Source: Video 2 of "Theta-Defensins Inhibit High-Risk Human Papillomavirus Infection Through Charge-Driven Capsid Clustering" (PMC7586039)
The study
The authors test whether RTD-1, a small, positively charged cyclic defensin peptide from rhesus macaques, affects infection by human papillomavirus, and whether it acts on the virus capsid or on the host cell.

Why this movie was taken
It is one run in a set comparing HPV16 virus-like particles (VLPs) alone, VLPs with 1, 2 or 5 μg/ml RTD-1, and RTD-1 alone. This run is VLPs incubated with 1 μg/ml RTD-1, the lowest dose in the set. There are no cells: the sample is particles in liquid in the flow cell of a NanoSight NS300, which records scattered light for nanoparticle tracking analysis of particle number and size. The image is greyscale, a single panel, with no fluorescent marker; bright signal is light scattered by material in the sample. An untreated VLP is about 55 nm across. Frame interval, real duration and scale are not given; the file has 749 frames, and no printed clock or scale bar.

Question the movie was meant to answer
What do the light-scattering objects look like, in number, size, brightness and motion, when HPV16 VLPs have been incubated with 1 μg/ml RTD-1?

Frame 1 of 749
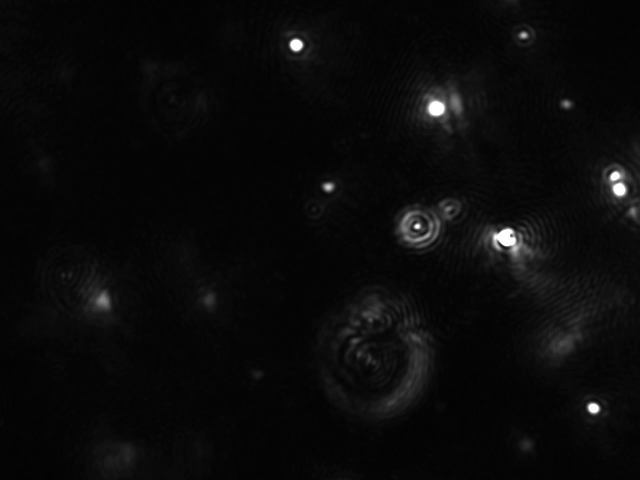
The sample is a suspension of HPV16 capsid shells without cells, so whatever RTD-1 does here it must do to the particles themselves. An HPV16 capsid is built from 72 pentamers of the L1 protein, and well-dispersed VLPs about 55 nm across should jitter independently by Brownian motion. RTD-1 is an 18-residue ring held by three disulfides. Other defensins act on capsids in different ways: α-defensins inhibit BK polyomavirus mainly by aggregating it, whereas HD5 stabilises the HPV16 capsid instead (PMC6755940). A cationic peptide could clump capsids by neutralising repulsive surface charge or by bridging neighbours, and this run asks whether the lowest dose is enough.

The suspension already looks heterogeneous: roughly ten compact scatterers, several saturated, share the field with much dimmer ones, rather than a dense population of uniform faint points. Scattering from particles this small rises with about the sixth power of diameter, so the brightest objects are probably clusters of many capsids. Bright compact spots alone do not reveal the peptide, because the VLP-only run also holds about five saturated ones per frame, probably pre-existing aggregates or contaminants. Two bright particles lie side by side, but they may only overlap in projection. The broad ringed halos come from strong scatterers out of focus, so their width is not particle size. Single VLPs may be present but too faint to see, and one frame cannot yet show mobility.

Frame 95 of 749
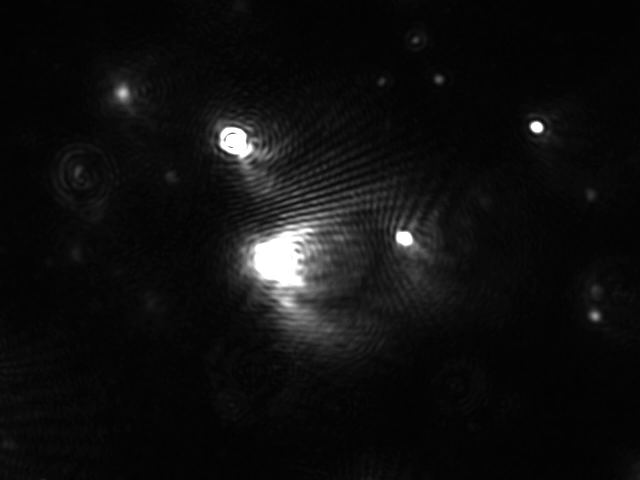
The whole suspension is being carried through the flow cell, so the field now holds a different set of particles, and changes in number or brightness here are not aggregation in progress. Neighbouring scatterers travel the same way at roughly similar speed, which is bulk flow rather than self-diffusion.

On top of that flow, particles move independently. Three dim ones that entered close together shifted relative to one another and spread apart, as expected for small diffusing particles. Two bright compact ones also wobble across the flow by similar amounts from step to step, so their motion does not yet show that they are larger. Their brightness still makes multi-capsid clusters probable.

The largest scatterer yet came in already assembled. It looked irregular and two-lobed, then more compact, which could mean a tumbling aggregate or two overlapping clusters. Saturation hides its true outline, so fusion is not shown. The VLP-only run has no scatterer with so large a saturated mass, so this object is the first hint of an RTD-1 effect at 1 μg/ml, though it is one object in one run.

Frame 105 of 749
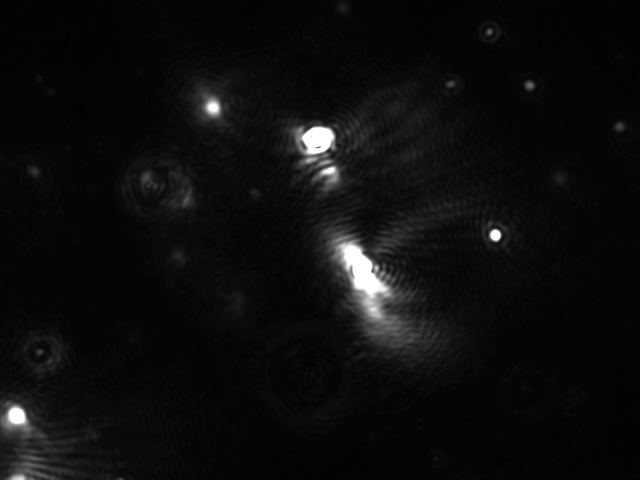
The largest scatterer is probably an irregular, non-spherical cluster tumbling as the flow carries it along. Its bright core alternates between broad and narrow, shows a notch and ends elongated, but it broadens again midway and sheds no separate piece, so rotation explains this better than growth or break-up. A compact sphere of capsids should not change this way, whereas a loosely bridged clump could. This strengthens the tumbling reading, although saturation still hides its true shape.

Its bright upper neighbour keeps nearly the same spacing, so the two are not merging. That neighbour gains a side lobe, perhaps an attached piece turning into view or a second particle at another depth.

One compact scatterer dims sharply while still in view, so the earlier link between brightness and cluster size was too simple: orientation and depth in the laser sheet probably matter too. The dim particles continue to separate, through diffusion or different flow speeds at different depths. No association or dissociation is shown.

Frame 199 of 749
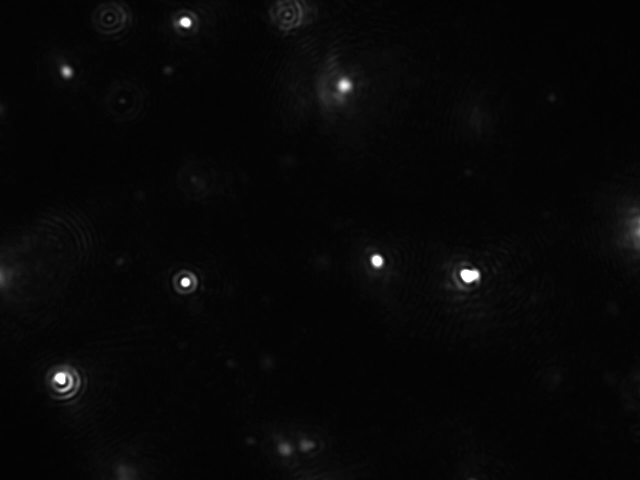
The suspension keeps flowing through at a steady pace, and it carries the largest cluster and its neighbour out of view still apart, so neither fusion nor break-up was seen. The neighbour's side lobe settles into a separate compact spot that gradually draws away ahead of it. It was therefore probably a second particle at another depth, striped by overlapping light, rather than an attached piece.

A second strong scatterer follows them in as a broad, saturated mass. Downstream it appears as two lobes, first lined up across the flow, then side by side as nearly separate spots, then touching again. It stays together while drifting at about the same speed as a compact neighbour, which remains round. This is probably two joined clusters turning as one body, making accidental overlap less likely, although internal interference can also split its image. Its sharp dimming is not proof of fragmentation, since no other piece is seen leaving.

Another particle goes from barely visible to saturated as it drifts, without an obvious partner joining. Depth or orientation could explain that, further weakening brightness as a measure of size. Dim scatterers persist, so the population remains mixed.

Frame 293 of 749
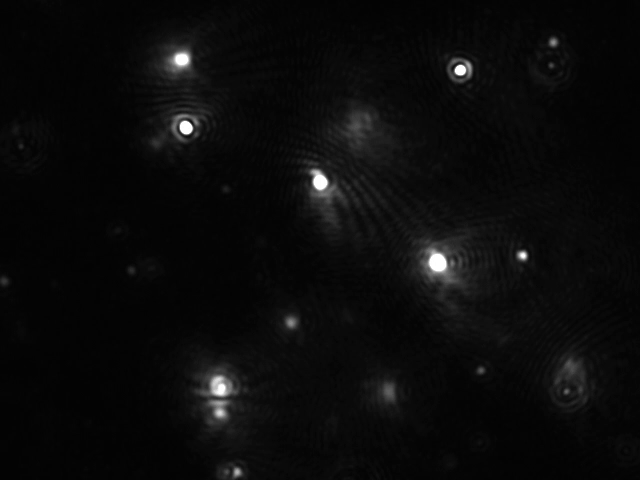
The flow keeps renewing the sample, and a group of strong scatterers, probably multi-capsid clusters, is now crossing together. They arrive already bright from upstream, so the fuller field reflects uneven sampling rather than clusters assembling here.

Particles at different depths probably move at different speeds, as expected for flow faster mid-channel. In the lower field, a dim scatterer catches up with a brighter one and now sits directly beside it. They entered apart, so this apparent doublet may be a chance alignment, not binding. It also makes the earlier two-lobed "joined cluster" less secure, though that pair held together longer.

Brightness again proves a poor gauge of size. One scatterer goes from faint haze to saturated with no visible partner joining, and the two leading members of the new group dim, then saturate again. Depth in the laser sheet or tumbling explains this more simply than repeated assembly and break-up. Dim particles still accompany the bright ones, so the population remains mixed at 1 μg/ml RTD-1.

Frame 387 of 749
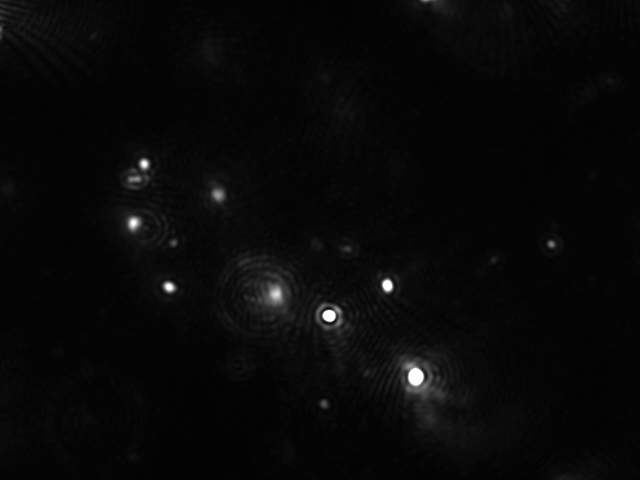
The flow now sorts the suspension by depth. In-focus scatterers cross quickly, while strongly defocused ones, with the widest rings, travel at roughly half to two-thirds that speed. Suspended particles move with the local liquid whatever their size, so this supports slower flow nearer a wall.

It also settles the close pair in the lower field. Its members drifted apart into separate spots, so they were overlapping in projection, not bound.

A new trio of strong scatterers, probably multi-capsid clusters, entered already assembled. Two hold nearly constant spacing and the third falls behind, so they show neither fusion nor attraction. Each dims or shrinks and some recover saturation without visible exchange of material, consistent with tumbling or changing depth. Another cluster went from haze to a two-lobed form to one compact spot, again without a visible partner.

Dim particles persist alongside. At 1 μg/ml RTD-1 the clusters look stable during transit, but when they formed, and whether the peptide made them, remains open.

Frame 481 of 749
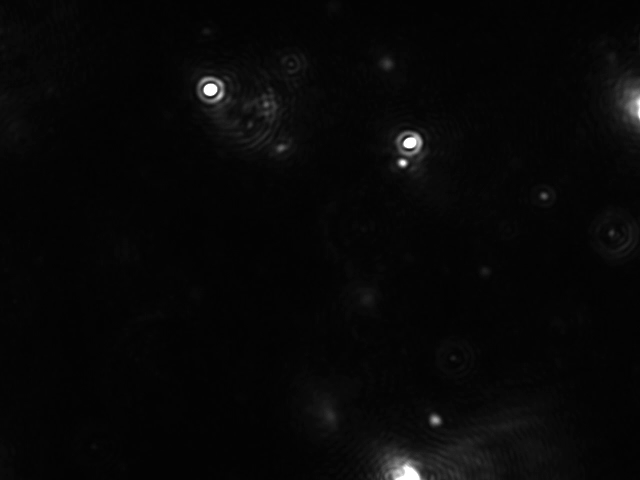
The suspension still holds strong scatterers, probably multi-capsid clusters, alongside much dimmer particles, and the clusters survive close encounters without joining. In the group seen last, a hazy cluster pulled away from a slow, wide-ringed particle and closed to roughly half its former distance behind a compact neighbour, but never overtook it; the two left as separate bodies. If RTD-1 leaves capsid surfaces sticky at this dose, that close approach, perhaps at different depths, did not reveal it.

Depth sorting needs refining: ringed particles tend to lag, but the broad hazy ones are now fastest. They probably lie on opposite sides of focus, with hazy ones nearer mid-channel, so my link between defocus and slow flow was too simple.

One large scatterer crosses with several shifting bright spots inside its rings, perhaps a rough, tumbling aggregate, though interference can produce this too. Elsewhere two compact spots enter side by side, merge into one, then reappear as a bright and a dim member stacked across the flow and travel on together. Their spacing keeps changing, so this is not a rigid doublet; a loosely held pair or two particles sharing a flow line are both possible, and neither binding nor dissociation is established. The sparser field reflects sampling, not loss of particles.

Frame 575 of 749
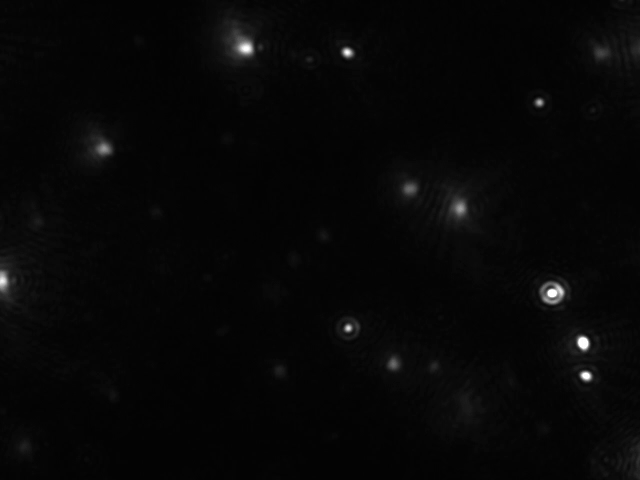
Two strong scatterers, probably multi-capsid clusters, appear to fuse and then come apart, but the flow explains it. Low in the field, a hazy cluster starts behind a ringed one, closes in, overlaps it as one huge irregular saturated mass, then emerges ahead. Both hold steady speeds, so they probably passed at different depths without sticking. A big, lumpy outline is therefore not enough to identify an aggregate, which weakens my earlier reading of the broad, two-lobed mass as joined clusters.

A better candidate crosses near the top: it goes from elongated to a dim stacked doublet, back to saturated, then several-lobed, at one speed throughout. That fits a rigid, irregular cluster tumbling.

In the new trio now leaving, the lower two outpace the ringed member, supporting depth sorting; none merge. Many dim particles persist, so the population remains mixed at 1 μg/ml RTD-1, with no association captured.

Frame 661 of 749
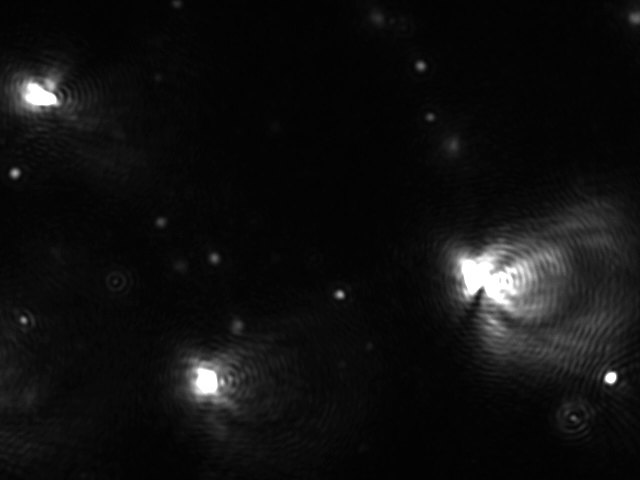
The suspension now delivers its strongest scatterer so far, probably a large, irregular clump of capsids, although a contaminant or overlapping clusters remain possible. It enters as a faint haze, flares into stacked saturated lobes, stretches diagonally, then becomes bow-tie shaped, all while moving at a steady speed. A rigid clump tumbling through the laser sheet fits this better than assembly on the spot, but its glare spreads far beyond the object and hides its size.

Two more strong scatterers follow upstream. The lower one brightens sharply without a visible partner joining. Below the giant, a compact cluster overtakes a ringed one and they separate, again without sticking.

Small dim particles still travel among these clusters. At 1 μg/ml, RTD-1 is only about 0.5 μM, while each capsid carries 360 L1 copies. If the peptide bridges capsids, patchy coverage could leave large clumps beside poorly bound particles, but that is a guess. The VLP-only run contains nothing with this much saturated glare, which favours a peptide effect over ordinary pre-existing aggregates.

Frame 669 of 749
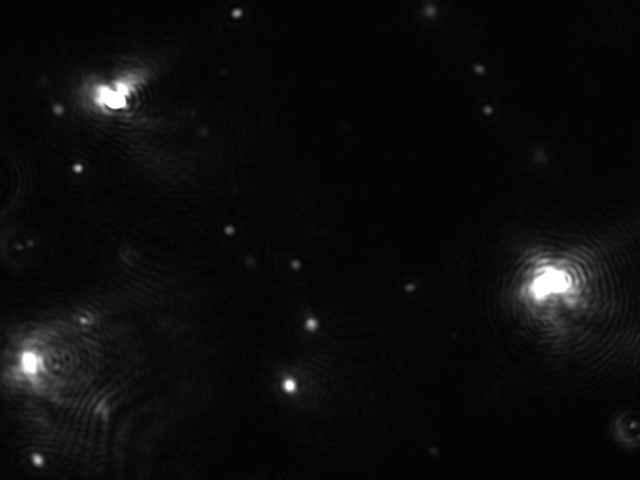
The largest scatterer probably remains one irregular clump of capsids that keeps turning as the flow carries it. Its core goes from a bow-tie to a broad wedge and then to a much smaller, compact mass, at steady speed and with no piece seen leaving. The long streak it briefly throws out is probably directional scatter, not a strand of capsids, since it vanishes at once. Its upstream neighbour likewise goes from elongated to compact to two-lobed, while the lower cluster dims sharply and partly recovers, so neither shows break-up or growth.

The dim particles give the cleaner mobility evidence: nearby ones shift across the flow in opposite directions, which uniform drift cannot explain but independent Brownian motion can. Another strong scatterer arrives low upstream, out of a haze and already bright. Small, mobile particles thus still coexist with large clusters at 1 μg/ml RTD-1, and no association is captured.

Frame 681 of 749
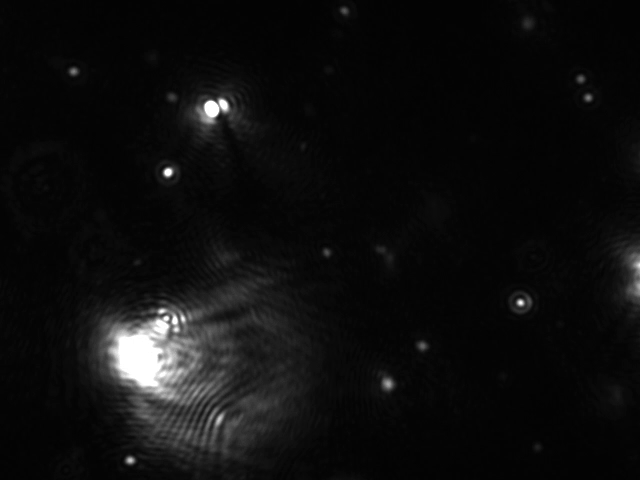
The suspension now brings through another large, probably multi-capsid clump while the giant leaves with no piece seen separating. The incoming lower cluster swells to a huge saturated mass, shrinks midway and swells again at a roughly steady speed, so changing orientation or depth explains this better than recruitment of capsids. It gains on a slower ringed particle until their glare overlaps; this is probably another pass at different depths, with no binding shown.

The upper cluster alternates between one elongated core and two unequal lobes that never drift apart, consistent with a lumpy body tumbling. The compact scatterer beneath it flickers strongly but stays round. A single, nearly spherical capsid should not do this simply by rotating, so it may be a small irregular cluster, although movement in depth is also possible.

Farther downstream, two dim particles move toward each other across the flow, then remain separately resolved. That fits Brownian motion and is not evidence of stickiness at 1 μg/ml RTD-1.

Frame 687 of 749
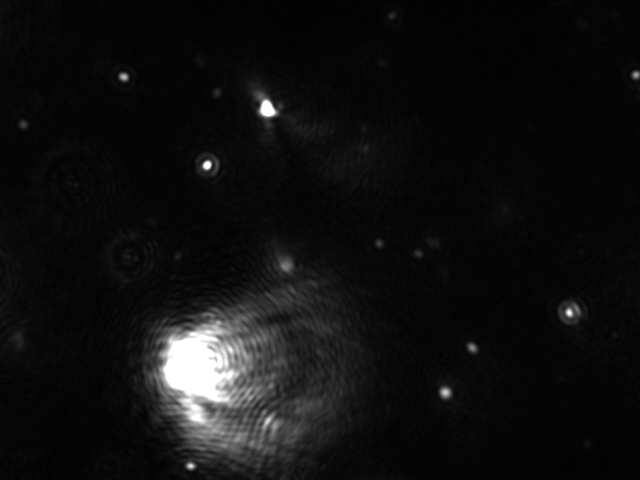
The incoming lower clump, probably many capsids stuck together, catches up with the slower ringed particle until its glare swallows that particle's rings. They can no longer be told apart, so this could be a pass at different depths or contact; the frames cannot decide. The clump's core lengthens and then broadens, but saturation prevents reading this as growth. A fainter striped scatterer below it keeps nearly constant spacing, which fits shared flow; its stripes are probably interference with the clump's light, so a physical link is not shown.

The upper cluster goes from two unequal lobes to one compact core while its diffuse scatter swings from one side to another, supporting a lumpy, turning body. The compact particle beneath it dims, then recovers with a clearer ring, making depth a stronger rival to my small-cluster reading.

A faint haze flashes into a compact spot and fades without a visible partner. Dim particles persist, so the population remains mixed.

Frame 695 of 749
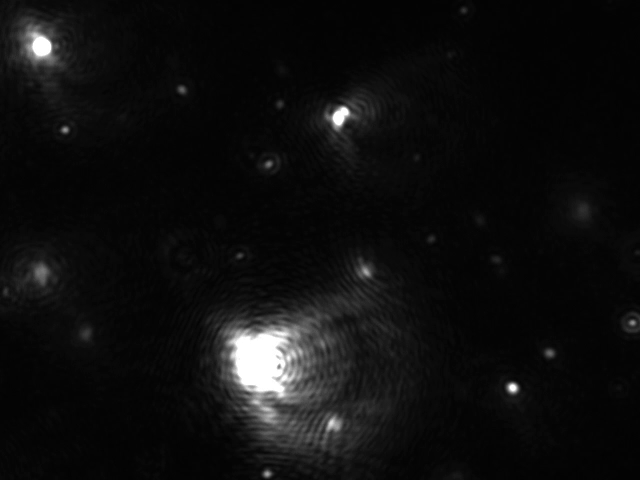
The upper cluster is probably a lumpy, multi-capsid body turning as the flow carries it. Its core goes from one compact mass to two touching lobes, and the lobe axis then swings by roughly a right angle, with neither lobe drifting free.

The large lower clump shrinks and re-expands at steady speed, which again argues against recruitment of capsids. Fine rings sit just ahead of its core. Similar rings were already there while the slower ringed particle was still visible off to one side, so they are probably the clump's own interference, not that particle. The ringed particle stays hidden, and pass or contact remains undecided. The striped companion splits into two spots and reverts to one. A second particle, keeping about the same lead over the clump, gains stripes too, so interference explains them better than a physical link.

Two neighbouring dim particles part: one drifts across the flow and falls behind, as expected for independent Brownian motion of small particles. Another strong scatterer arrives already bright, so 1 μg/ml RTD-1 still leaves a mixed population.

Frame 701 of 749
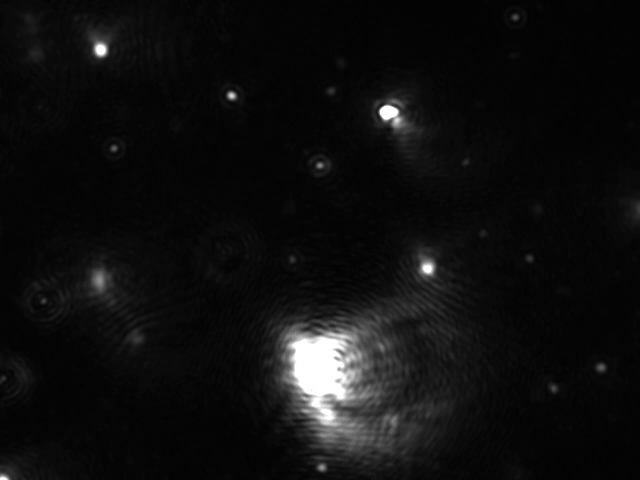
The suspension's large clumps, probably many capsids stuck together, ride the flow intact, and again the scattering changes faster than assembly would plausibly allow. The upper cluster goes from two lobes to a heart-shaped core, then stacked lobes, then one compact mass, with no piece leaving; this fits a lumpy body tumbling.

The lower clump stays saturated at steady speed. The ring pattern at its leading edge moves with it before fading into glare. A slower particle should have dropped back, so this supports the clump's own interference. The striped companion sharpens into one bright spot, then almost vanishes in a single step, so its brightness does not report capsid number.

Near the upstream edge, a hazy and a ringed particle overlap and then separate, without sticking. Small dim particles shift across the flow in opposite directions, consistent with Brownian motion, so mobile particles still coexist with clumps at 1 μg/ml RTD-1.

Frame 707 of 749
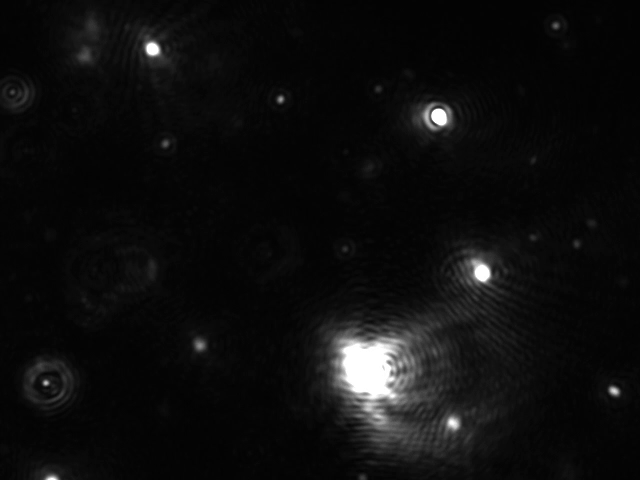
The large lower clump, probably many capsids stuck together, and its striped companion still travel at nearly the same speed. The small change in their spacing is no bigger than the wobble of the clump's saturated outline, so it shows neither separation nor attraction. Shared flow at a similar depth is enough to explain it; a physical link is not shown. The companion recovers from almost invisible, shows two spots while its light interferes with the clump's, then becomes one.

The upper cluster tumbles on, its core going from compact to several lobes to nearly round, with no piece leaving. The compact particle beneath it fades to dim haze, which favours movement in depth over my small-cluster reading. A strong scatterer upstream dims briefly and recovers, and a downstream particle flares while its neighbour remains separate, so neither shows assembly.

Two dim particles drift toward each other across the flow but stay resolved, as expected for Brownian motion. Small mobile particles still accompany large, stable clumps at 1 μg/ml RTD-1, and no association is captured.

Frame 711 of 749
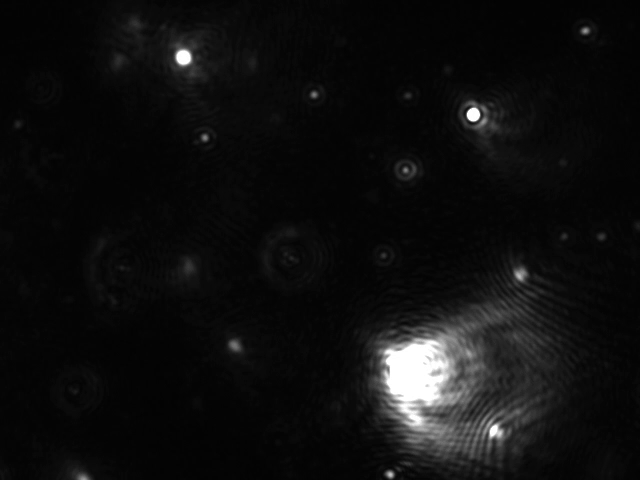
The large lower clump, probably many capsids stuck together, keeps flowing intact with its striped companion, and their spacing holds within the uncertainty set by the clump's saturated centre. The companion again splits into two spots inside the fringes and rejoins, as interference would produce. The pair's shared speed alone cannot tell neighbours at a similar depth from linked particles.

The upper cluster goes from one round core to two touching spots and back to one, consistent with a lumpy body turning rather than breaking and rejoining. The particle beneath it sharpens from haze into a ringed spot, again favouring movement in depth.

Upstream, a hazy scatterer pulls clear of a slower, broad ringed one. They had overlapped, so their parting supports depth-dependent flow, not dissociation. Two neighbouring dim particles also part, mostly along the flow, so different flow speeds may add to their Brownian motion. At 1 μg/ml RTD-1, dim particles and large clumps still coexist, with no association captured.

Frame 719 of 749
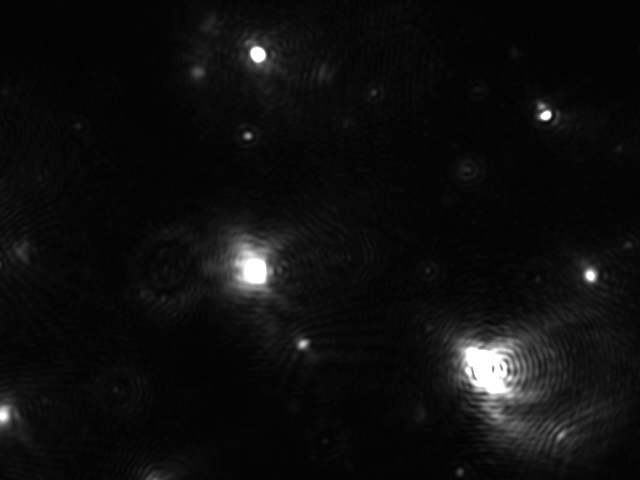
Another probable multi-capsid clump reveals itself mid-channel: a dim haze brightens progressively into a saturated mass while keeping its speed, and no partner joins it. The slower ringed particle behind it falls farther back, so this is probably entry into the bright, focused light or a turn toward the detector, not recruitment of capsids.

The large lower clump flows on intact as its core shrinks to an irregular wedge. Fine rings at its leading edge are now sharply concentric, and their centre stays at the core as both move. Other giant scatterers showed the same rings on their downstream side, so they are probably the clump's own interference and say nothing about a hidden neighbour.

The upper cluster alternates between one core and two unequal lobes without shedding a piece, as a lumpy tumbling body would. Upstream of it, another strong scatterer overtakes a slow dim particle well to its side, which reflects depth-dependent flow. Dim particles still accompany clumps at 1 μg/ml RTD-1, with no association captured.

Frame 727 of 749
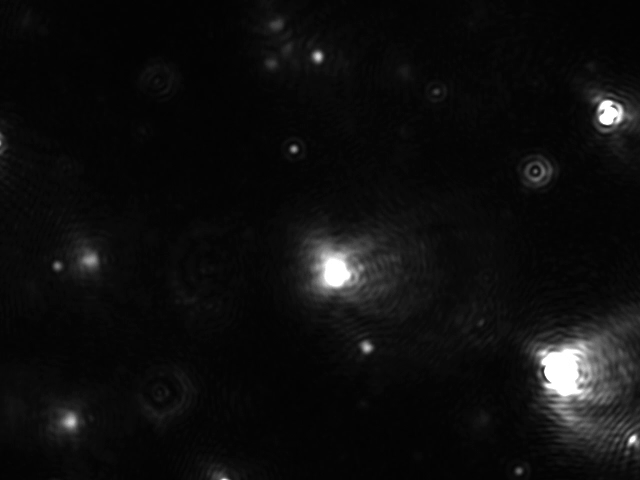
The probable multi-capsid clump mid-channel reveals itself as a turning body: its core collapses from a saturated mass to a small spot in a single step, then recovers over the following frames at unchanged speed. So heavy an object should not diffuse in and out of focus that fast, so tumbling now seems likelier than the progressive entry into focus I suggested.

The large lower clump also shrinks briefly to one compact core and re-expands without shedding a piece. No second particle shows beside the small core, so its overlapped ringed neighbour remains unresolved. A different, slower ringed particle upstream flashes and fades as the clump outruns it.

Among the small scatterers, one below the top bright particle wanders across the flow and then stops drifting sideways, while its bright neighbour barely deviates. That irregular path fits Brownian motion. Dim, mobile particles and intact clumps still coexist at 1 μg/ml RTD-1, with no association captured.

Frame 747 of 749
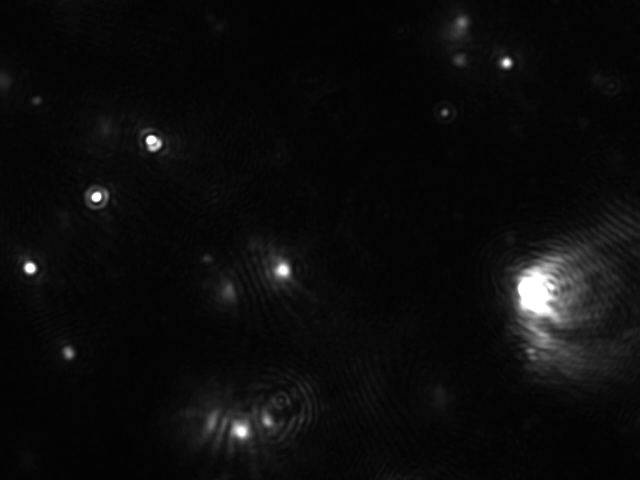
The mid-channel clump, probably many capsids stuck together, flows on as one body: its core shrinks, recovers, becomes compact, then flares again, with no piece leaving. This repetition strengthens the tumbling reading. The clump also catches up with the dim particle beside it until glare nearly hides that particle, a likely pass at different depths, not capture. The large lower clump leaves intact, with its overlapped ringed particle never resolved.

A new cluster enters as two touching spots, then appears elongated, compact and notched without separating, as a lumpy body would. Low upstream, a bright scatterer closes on a slower ringed particle while a haze gains from behind. The fringes between them show overlapping light, not contact.

The small particle below the top bright one turns back and now drifts the other way across the flow, past where it started, while its bright neighbour moves much less. A reversal cannot come from steady flow, so it is good evidence of Brownian motion. Near the movie's end, mobile dim particles still coexist with preassembled clumps at 1 μg/ml RTD-1; no association was captured.

